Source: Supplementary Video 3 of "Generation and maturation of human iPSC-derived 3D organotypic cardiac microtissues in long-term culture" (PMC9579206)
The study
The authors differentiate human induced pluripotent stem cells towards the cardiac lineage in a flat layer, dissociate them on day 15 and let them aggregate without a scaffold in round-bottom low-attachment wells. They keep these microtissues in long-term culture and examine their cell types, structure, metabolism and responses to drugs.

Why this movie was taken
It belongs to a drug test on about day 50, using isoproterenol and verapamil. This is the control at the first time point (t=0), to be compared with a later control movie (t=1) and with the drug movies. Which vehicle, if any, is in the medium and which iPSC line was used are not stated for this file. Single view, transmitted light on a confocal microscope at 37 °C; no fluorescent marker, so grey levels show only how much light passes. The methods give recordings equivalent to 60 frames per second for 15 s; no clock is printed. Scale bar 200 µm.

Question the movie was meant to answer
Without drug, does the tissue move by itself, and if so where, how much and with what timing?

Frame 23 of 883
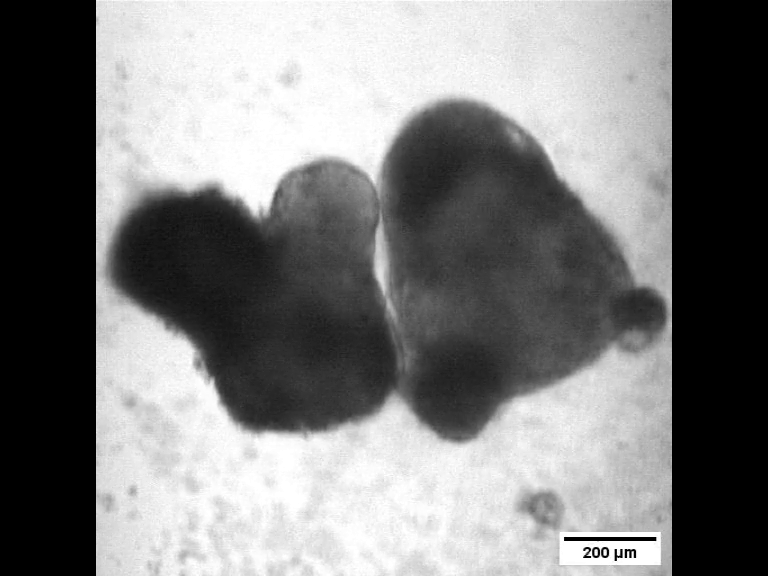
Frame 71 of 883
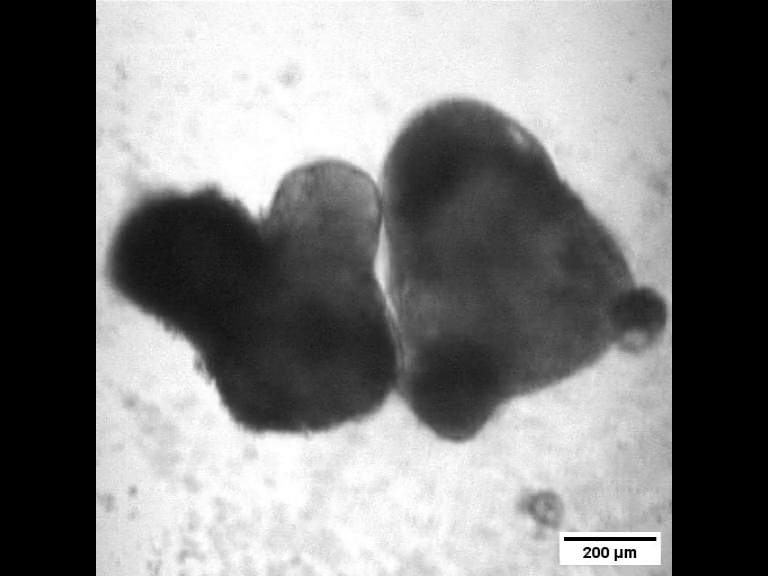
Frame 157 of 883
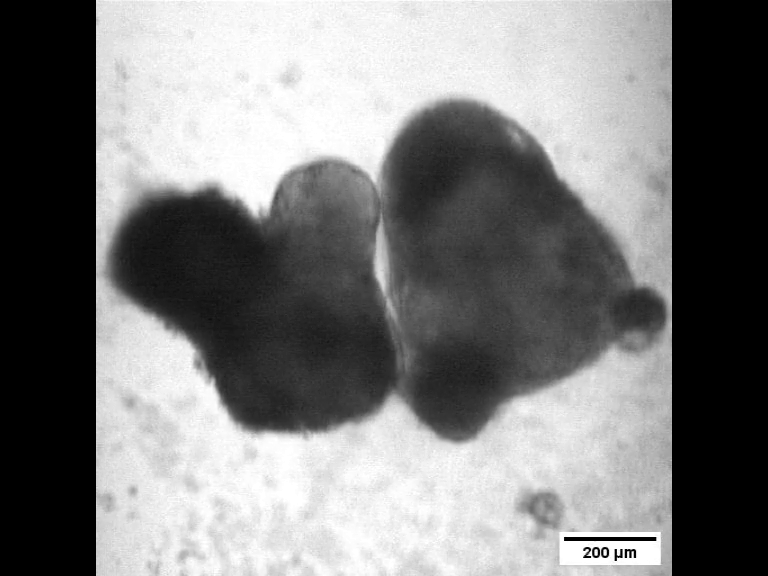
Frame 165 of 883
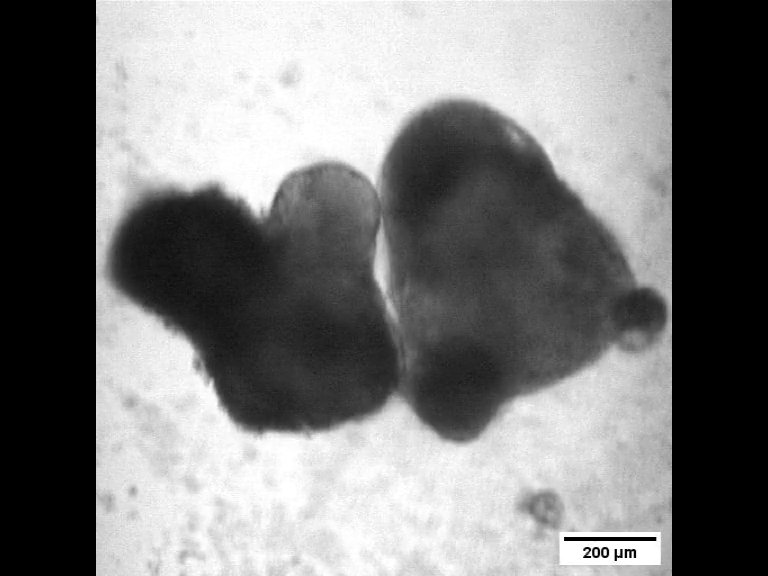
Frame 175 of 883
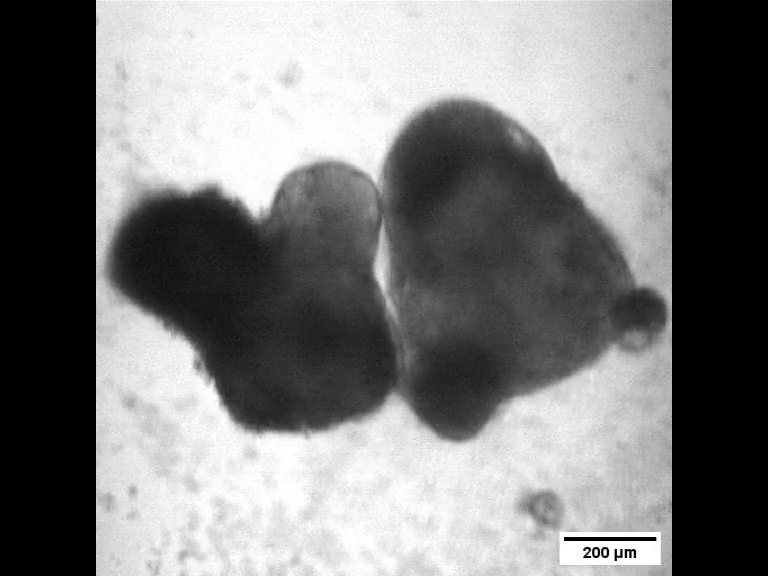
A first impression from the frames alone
The right body's crown leads its lower tip in every beat, so the pivot of its turn seems to shift within a beat. Seen: at onset the crown has usually moved 3–4 µm toward the lobe while the lower tip has moved only about 1.5–3 µm (frames 23, 157, 269, 407, 551, 689, 821). Near frame 549 the crown starts ahead of the tip. About 0.13 s later (frame 165) the crown is still at about 4 µm while the tip has gone on to almost 5 µm. Fixed lever arms would keep the crown-to-tip ratio constant, but it reverses. Inference: this strains my earlier reading that the left base simply levers the body round from below. The withdrawing lobe may first pull the crown through their shoulder contact, with the base pushing the lower lobe afterwards. Alternatively the right body contracts on its own, or fluid in the closing and opening cleft drags it. The two contacts would then transmit force in opposite senses at different times.

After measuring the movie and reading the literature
A beating heart-tissue lump swings its neighbour
In two films of what looks like one pair of touching lab-grown heart tissues, one lump hardly changes shape in the image but swings like a stiff body in every beat, and the point it swings about slides by roughly a tenth of a millimetre; that its neighbour drives it at two contact sites is likely but untested.

What drives the motion is untested: there is no calcium signal, force, cut contact or second view, and the pair was seen only twice.

The movie shows two touching lumps of human cardiac tissue. In all seven beats the left one deforms, while the right one turns anticlockwise by about 0.02 rad and swings back. The first reader thought the right lump's pivot shifts within each beat.

It does. By interior texture, the crown's leftward motion exceeds the lower lobe's rightward motion in 7 of 7 beats at onset and falls below it in 7 of 7 about 0.24 s later. The fitted pivot rises from y=312 px at onset to 271 at the peak and about 255 in relaxation. At matched rotation on rise and fall, the outline gives a shift of about 114 µm up and 37 µm left. Synthetic movies turned about a fixed point do not show this, although heavy compression drifts 8 px the same way. That control was run on the outline, not on texture. One correction: crown and right tip edge start together; they differ in how fast they fill their excursion.

The later control movie, by its shape the same pair, repeats the pivot shift. Its beats are less uniform: crown-dominant at onset in 6 of 7, lower-dominant at the end in 5 of 7.

The right lump scarcely strains in texture (≤0.17%), whereas the same fit finds about 2% in the left lump. So it looks carried. Left tissue at the upper contact moves left early; at the lower contact it moves right later. Interpolating between those two motions puts the pivot within 1-27 px of its measured height (my arithmetic). I infer a stiff passenger driven at two sites with changing weights, about 65% likely. This keeps the reader's two contacts, but not a strict pull-then-push.

Several measurements cut against it. The contact patches were chosen by eye, and all four alternatives correlated poorly (0.35-0.52). At the lower contact in the first movie the passenger moves farther than its driver. In the second movie the base's edge reverses while the tip is still displaced. The upper contact slips or stretches, the bud lags, and outline fits worsen toward the peak. Weak or out-of-plane contraction, tilt and drag remain open.

Fig. 8 and the text seen report only beat rate and a scalar trace. That trace method lacks direction. The nearest opened paper couples two beating spheroids by compression; it measures no rotation. What remains new is one pair with a carried partner and a moving pivot.

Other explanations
(a) Right body contracts itself: about 15%. For: it should contain cardiac cells; the outline misfit and the passenger outrunning its driver at the lower contact in Video 3. Against: texture strain ≤0.17% beside about 2% in the neighbour; synthetic fixed-pivot outlines also give R2 only 0.82-0.86. Weak or out-of-plane activity is not excluded.
(b) Strict sequence, lobe pulls first and base pushes afterwards (reader's version): a variant of the best explanation, about 10% of its 65%. Against: the lower contact already moves at +0 (0.9 µm).
(c) Tilt or rolling of a 3D body seen in projection: about 10%; no second view.
(d) Fluid drag in the cleft: about 5%; motion follows displacement and returns, but reversible drag would return as well.
(e) One fixed lever: <3%; pivot shift in 2 of 2 movies against the synthetic fixed pivot.
(f) Raster skew, codec or display: <3%. Skew is at most one 17 ms frame, the shift runs over about 200 ms; codec steps exist in outline profiles, but texture agrees.
Remaining few per cent: unlisted causes.

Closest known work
Nearest opened: PMC8313529, pairs of iPSC cardiac spheroids that synchronise under compression with mechanical coupling. Same: two cardiac aggregates interacting mechanically. Differs: both beat, coupled through a plate and probe; areas and heights are measured, not rotation of a partner. Left as new: a nearly non-straining partner turned about a moving pivot, in one pair.
PMC5929561 (opened): fused cardiac spheroids conduct impulses across junctions; electrical.
PMC5805275 (opened): MUSCLEMOTION sums pixel change and lacks vector direction, so it cannot separate carried from contracting tissue.
Abstract listings only: PMC6224482, marker-free motion tracking; PMC12119561, rigid heart motion as an error source.
Other searches showed no match; they cover titles and abstracts of one index.

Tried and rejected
Outline tracking alone: sensitive to macroblock steps, so texture was added. Crown earlier than tip in onset: rejected. Fixed pivot plus noise or compression: rejected for +0 to +14 frames. Active right-body shortening: not found in texture, though outline affine strain reached 0.28%. Points on the translucent lobe: noisy, the threshold contour cuts through it. Patches with beat SEM above 0.35 µm were dropped before the texture fits. Scripts failed at checks and were redone. Not done: texture fit on synthetic movies, confidence limits on strain, odd frames, an independent pair.

